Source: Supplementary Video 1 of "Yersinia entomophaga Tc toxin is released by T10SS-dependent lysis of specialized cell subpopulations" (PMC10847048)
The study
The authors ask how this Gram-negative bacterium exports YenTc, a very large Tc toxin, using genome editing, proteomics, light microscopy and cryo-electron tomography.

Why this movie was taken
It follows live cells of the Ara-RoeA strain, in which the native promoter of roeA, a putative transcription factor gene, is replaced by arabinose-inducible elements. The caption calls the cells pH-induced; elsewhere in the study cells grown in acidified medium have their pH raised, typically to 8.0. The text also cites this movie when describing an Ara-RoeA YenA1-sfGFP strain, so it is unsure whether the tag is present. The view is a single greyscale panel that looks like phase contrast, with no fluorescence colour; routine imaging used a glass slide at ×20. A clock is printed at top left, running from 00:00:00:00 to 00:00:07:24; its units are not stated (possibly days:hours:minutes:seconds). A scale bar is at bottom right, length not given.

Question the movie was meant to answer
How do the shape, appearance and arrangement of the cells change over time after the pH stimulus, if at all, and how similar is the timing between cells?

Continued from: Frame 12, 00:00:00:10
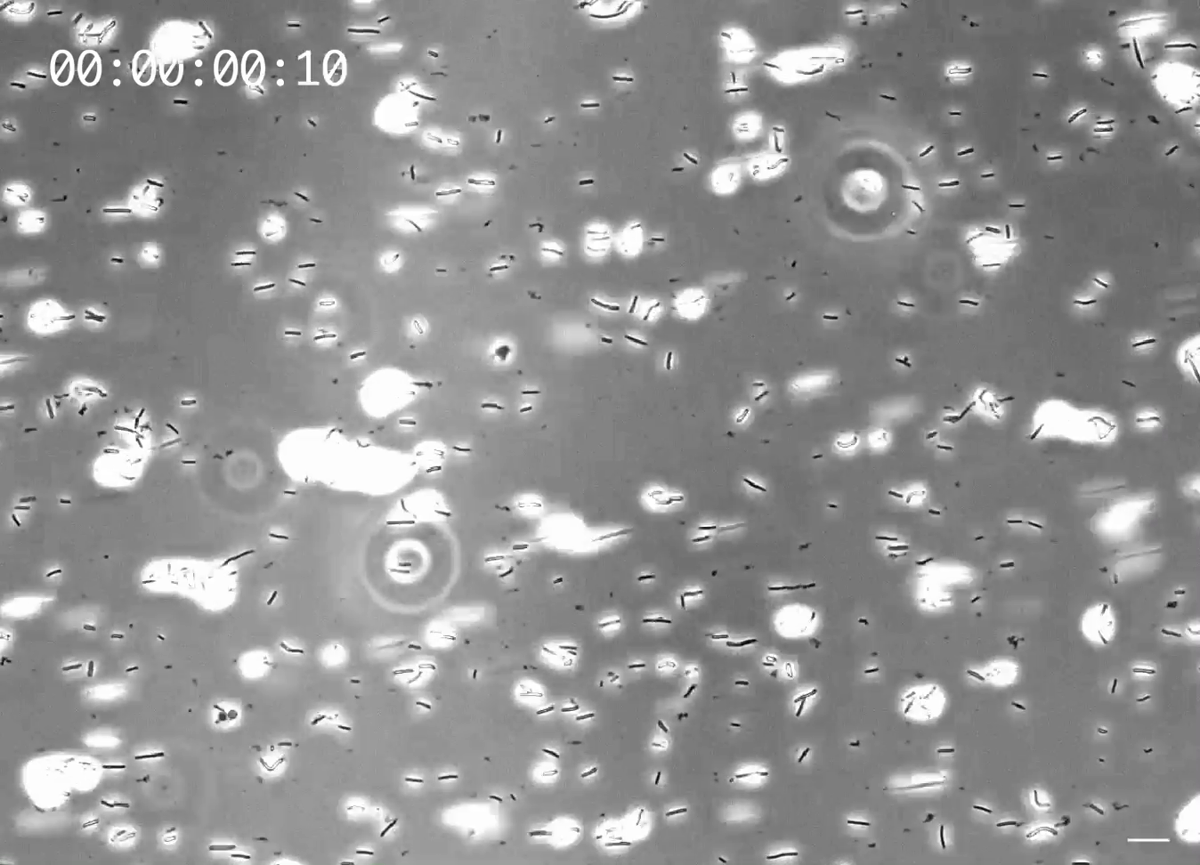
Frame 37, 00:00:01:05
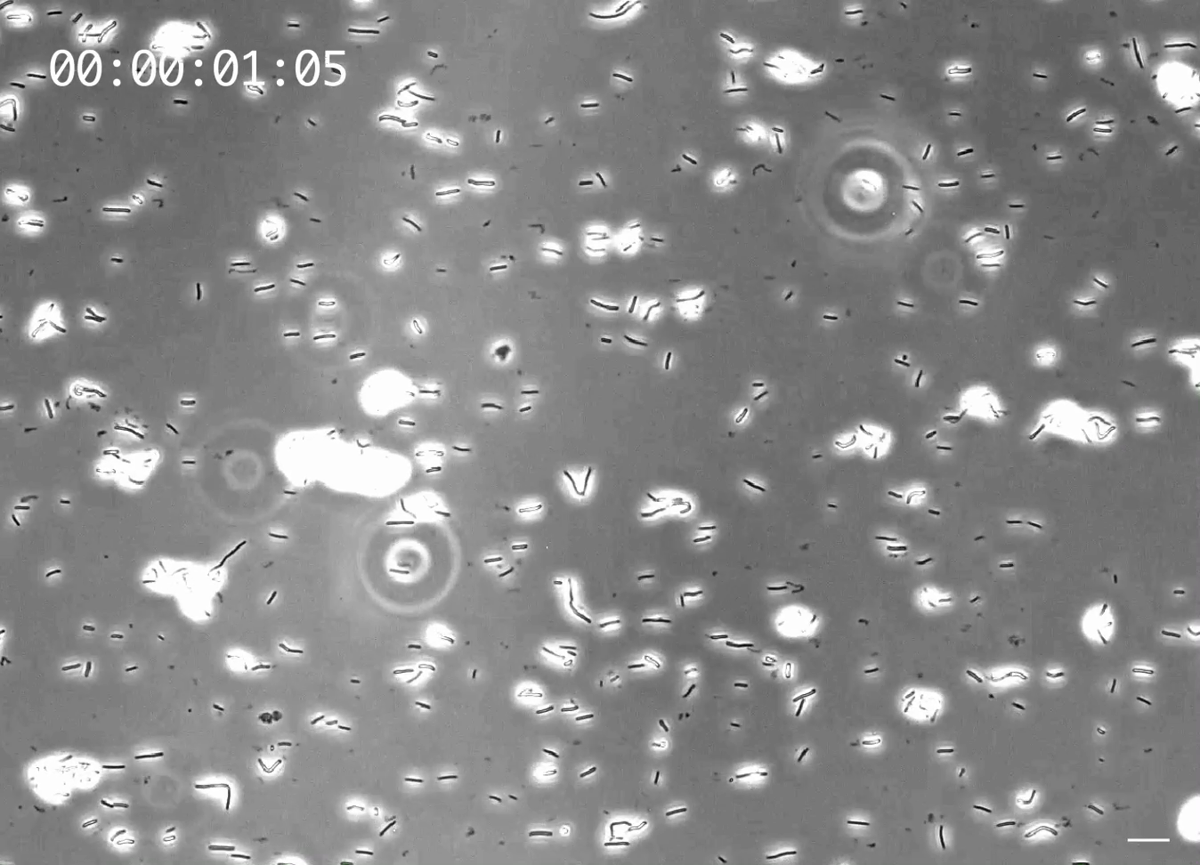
The Yersinia cells have moved from being carried by the current to settling. The streaks disappear early in the interval, so flow has nearly stopped, though a few clumps and single rods still arrive or shift. Clumps thin to countable rods, a V-shaped pair lands right of the large aggregate, and a late-arriving cluster lodges against a pale-haloed group further right. These changes are delivery and attachment, not growth.

The curved rod, its upright neighbour and the bent pair hold, and the curved rod looks dark again, so its earlier paleness was probably defocus. Most rods remain dark and straight, and a minority stay pale-centred with bright outlines. The chain right of centre behaves differently: its thin, halo-free tail undulates and then curls into a hook, while the haloed rod it adjoins stays straight. Late in the interval a similar thin, limp body settles against a straight, full rod at upper left. Such floppiness is what a cell that has lost turgor and contents would show, so a few cells are probably already empty, whether from this stimulus or from before.

No shared envelope response has begun. The clock's last field passes 25 and rolls over well before 60, so it is probably a playback frame count, leaving real elapsed time unknown.

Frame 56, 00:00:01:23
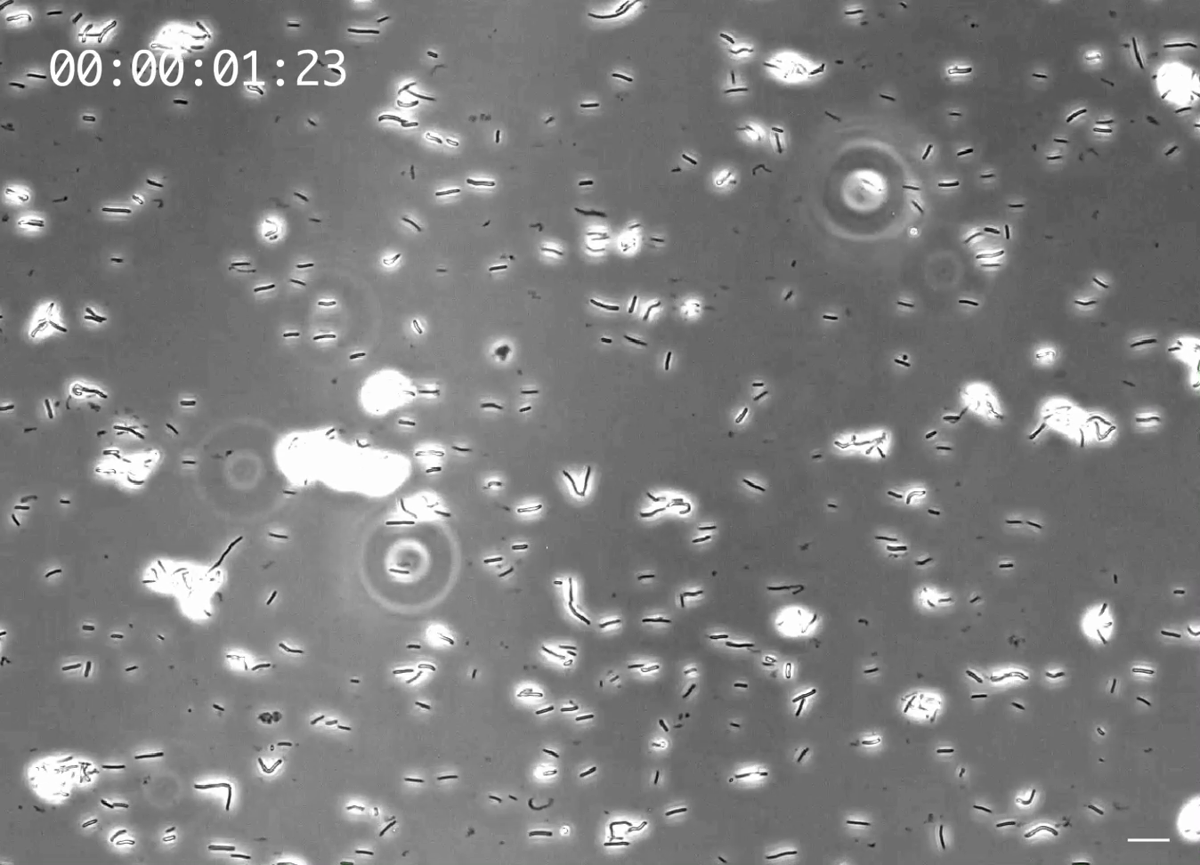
The first Yersinia cells now lose contents in view, while nearly all others stay full. A long rod rolls off the small cluster beside the bent pair, tumbles over the paired clump at upper centre and lodges upright above it, still brightly haloed. Around 01:15 it loses its halo within a frame or so, swings nearly level and becomes kinked, though still dark. Its wall has probably been breached: a fall in internal density removes the halo first, and lost turgor then lets the rod bend. Because neighbours in the same focal plane keep their halos, refocusing does not explain it.

Other signs are local. A few rods at the inner edge of the clump at lower left turn ragged, and the straight rod attached to the hooked tail right of centre loses much of its halo by the end. Near the lower edge, a dark, halo-free body drifts in and curls into a C, already limp on arrival. These are single events, not a wave.

Single rods and the V-shaped pair keep their places, and the looser group to the right opens into countable dark cells by rearrangement. Several rods that looked pale in the upper left-centre now look darker, which refocusing or a slow fall in density would both produce.

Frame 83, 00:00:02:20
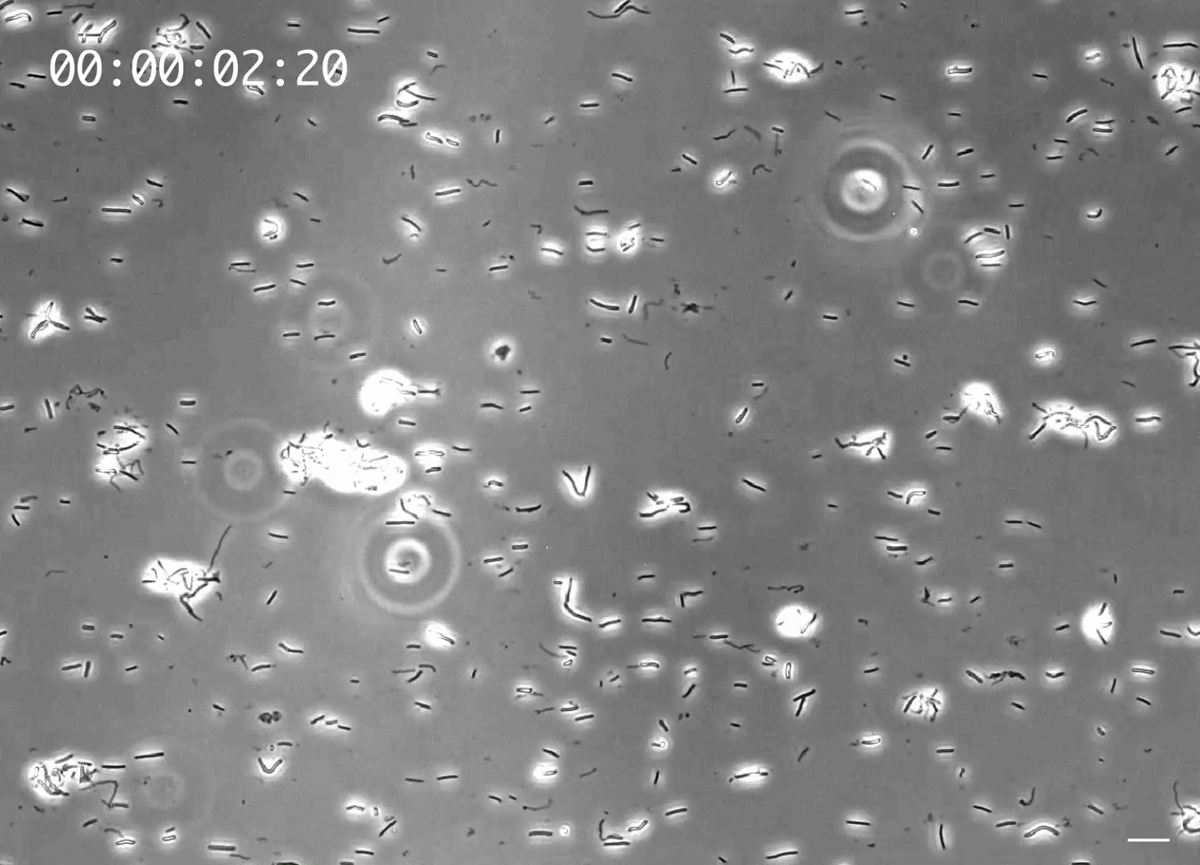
Loss of contents is now spreading beyond the few Yersinia cells that failed first. A small cluster below the clump bearing a long filament loses its glare early in the interval and becomes grey, ragged rods. A group at left and the cluster right of centre follow, then many more by the end. The filament itself fades and swings more upright, and several isolated rods turn thin, faint and kinked. Nearby rods stay sharp and dark, so defocus or flow cannot explain this. Escaping protein and ribosomes would lower refractive index, leaving limp envelopes; lysis proteins acting on the wall are a plausible cause, not seen here.

Timing is staggered: members of a cluster often change close together, while most single rods still look full, with only about one in ten having failed. Shared conditions or signals could explain that, as could a common state. Real fading leaves low-contrast grey bodies, and one haloed, pale-centred rod has turned dark, so such rods are better read as optically thick, full cells than as cells that have already emptied.

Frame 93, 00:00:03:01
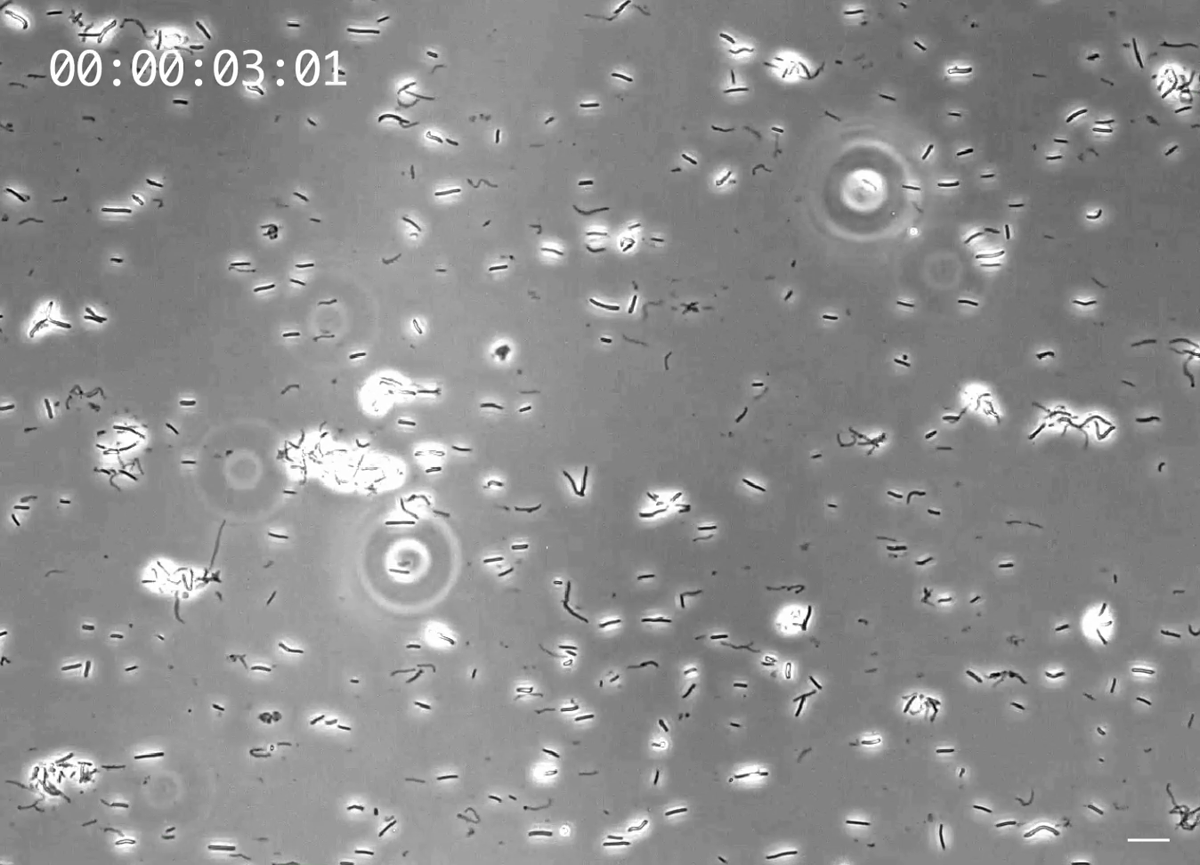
Content loss is spreading through the Yersinia population cell by cell rather than as one wave. Early in the interval a round clump at upper left collapses from glare to a small ragged knot. To the right, a cluster already failing at one end dims progressively until all its members are grey and kinked, so even touching cells open at different times. Part of the largest aggregate's glare also gives way to visible rods. The bent chain below the V-shaped pair thins and loses its halo, as a wall no longer supported by turgor and dense cytoplasm would. Many short single rods remain straight and dark; clumped and longer cells seem to fail sooner, probably reflecting physiological state or shared surroundings.

Several haloed, pale-centred rods turn dark, some thin and bent, while neighbours stay in focus. I earlier credited such darkening to refocusing, but it may be an early step of emptying, since optically thick, full cells can look bright in phase contrast.

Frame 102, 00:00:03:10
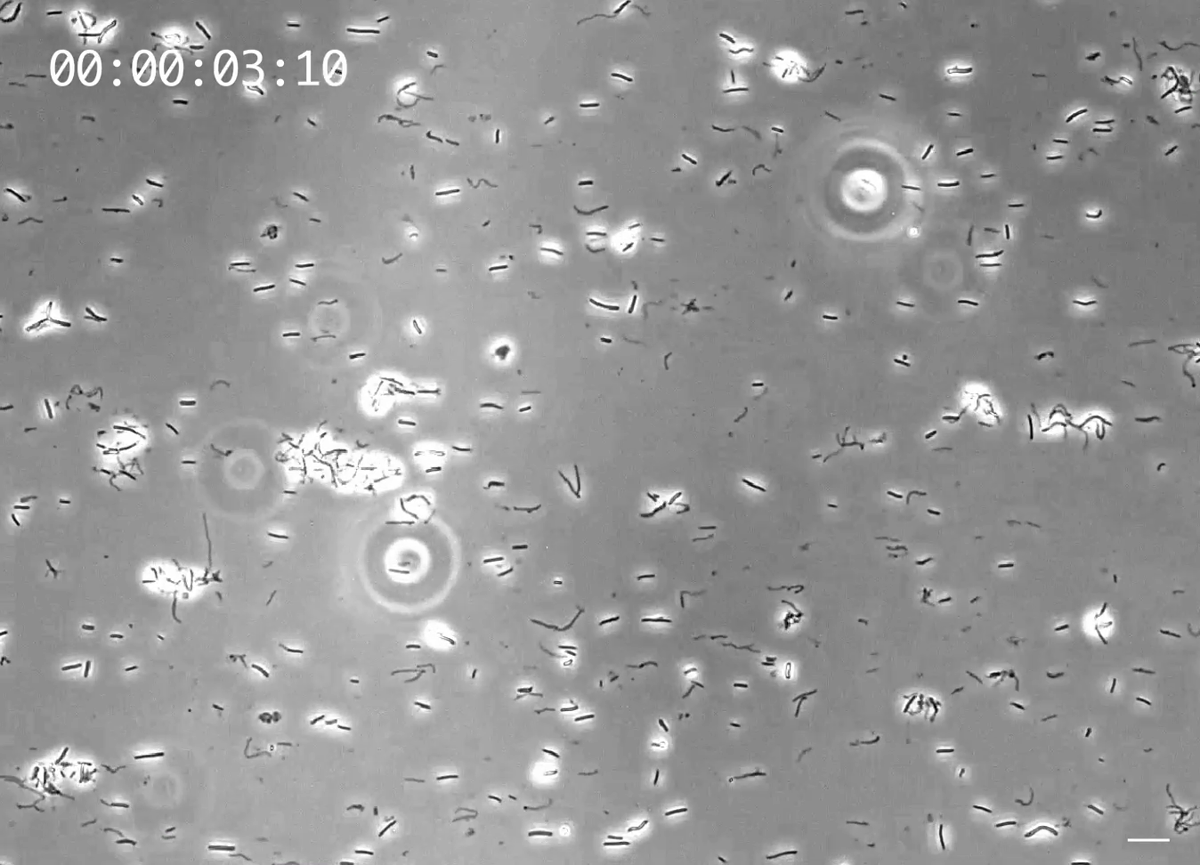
Content loss keeps spreading through the Yersinia cells, with individual failures much faster than the population's response. A glowing rod in the lower right loses its halo between successive frames and thins to a grey body over the next two. A pair of straight, dark rods right of centre turns ragged just as early, so short, free cells are now joining the clumped and longer ones. That speed fits sudden envelope failure better than slow leakage.

A round clump below centre instead dims stepwise to a small, kinked knot, probably as its members open in turn. The bent chain below the V-shaped pair swings from a steep bend through nearly flat into a shallow V, flexing along its length as a limp envelope might. The V-shaped pair itself is losing its halo by the end, one arm after the other. The glowing rod's fading supports the revised view that some bright cells are full.

Collapsed bodies remain, so the envelopes are breached rather than dissolved. In Serratia, holin and endolysin-type proteins are needed to export chitinases (PMC5778951); similar proteins could act here, but none is visible. Many neighbours stay dark and straight, so a shared stimulus has not enforced a shared moment.

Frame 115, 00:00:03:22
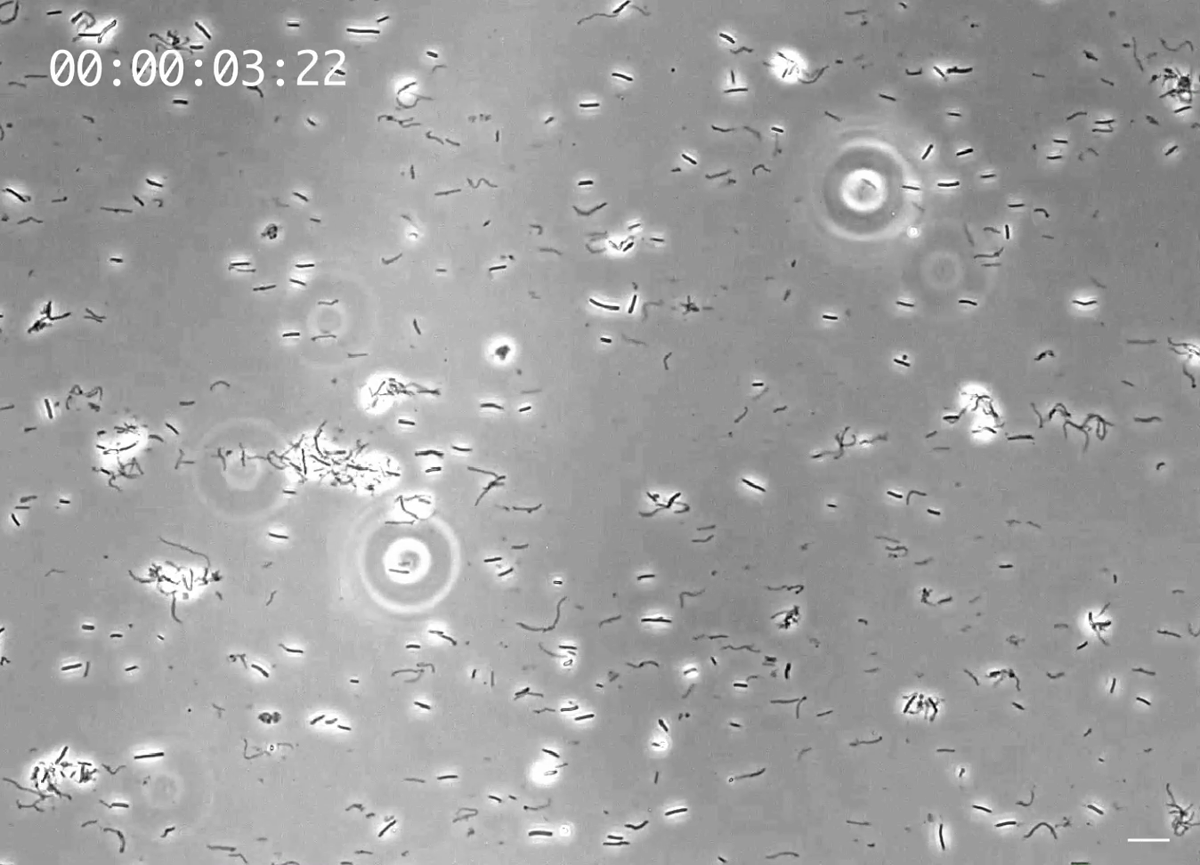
The Yersinia cells keep emptying one by one, and short free rods and clumped cells now fail side by side. A three-armed cluster at far left drops from glare to dark, ragged rods. A curled, haloed cell in the upper right holds for most of the interval, then loses its halo and opens into a thin, kinked body that shifts slightly. Its wall has probably lost turgor and contents together. A nearby parallel pair also turns grey and wavy.

Some change is movement instead. The upright rod beside the kinked cluster at right leaves early as bright material shifts left and joins the neighbouring clump, so not all the lost glow there is lysis. The V-shaped pair, its halo now gone, swings round and slides toward the large aggregate, its thin arms still meeting at one end. Weak flow could then shift it because collapse loosened its hold, although that is a guess; its joined pole evidently survives emptying.

The curved rod and its upright neighbour stay dark and sharp, so even cells exposed to the same medium still differ in timing, perhaps because lysis proteins reach threshold at different moments.

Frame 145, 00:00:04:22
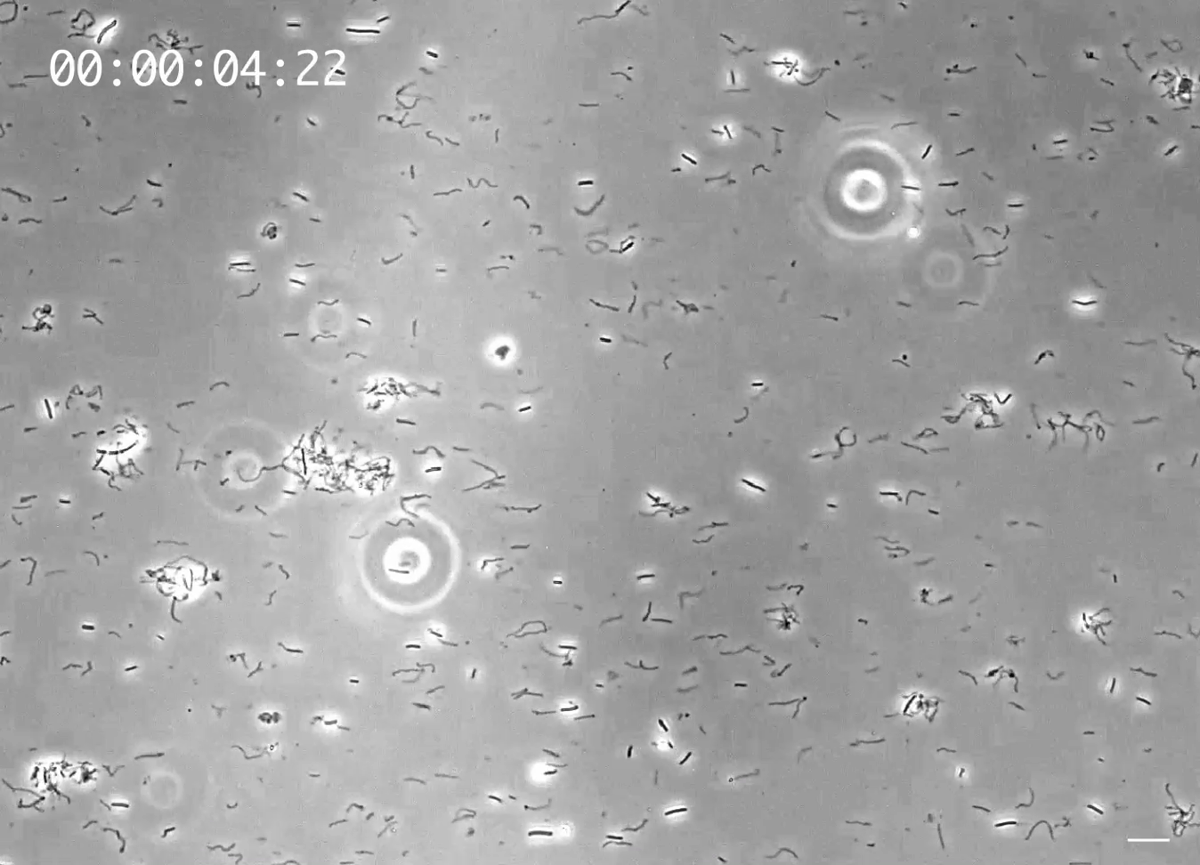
Content loss now reaches most of the Yersinia population, and the full rods are becoming the minority. The curved rod and its upright neighbour, stable since early in the movie, turn thin, grey and wavy almost together late in the interval, while many short free rods around them also fade. Their close timing could reflect shared ancestry, local signals or chance. The bright clump at right dims progressively over the first half into kinked bodies, and the largest aggregate loses most of its glare, as its members probably open in turn. A flexible thread at that aggregate's left end curls, probably a limp chain.

Some cells remain dark and straight, including long rods at the upper left and right of centre, so my earlier suggestion that longer cells fail sooner looks weak. Weak flow also delivers full cells: a dark V-shaped pair lands on the collapsed right clump late on. Counting the remaining full rods would therefore understate how many original cells have failed. Emptied envelopes persist, consistent with breaching rather than complete dissolution.

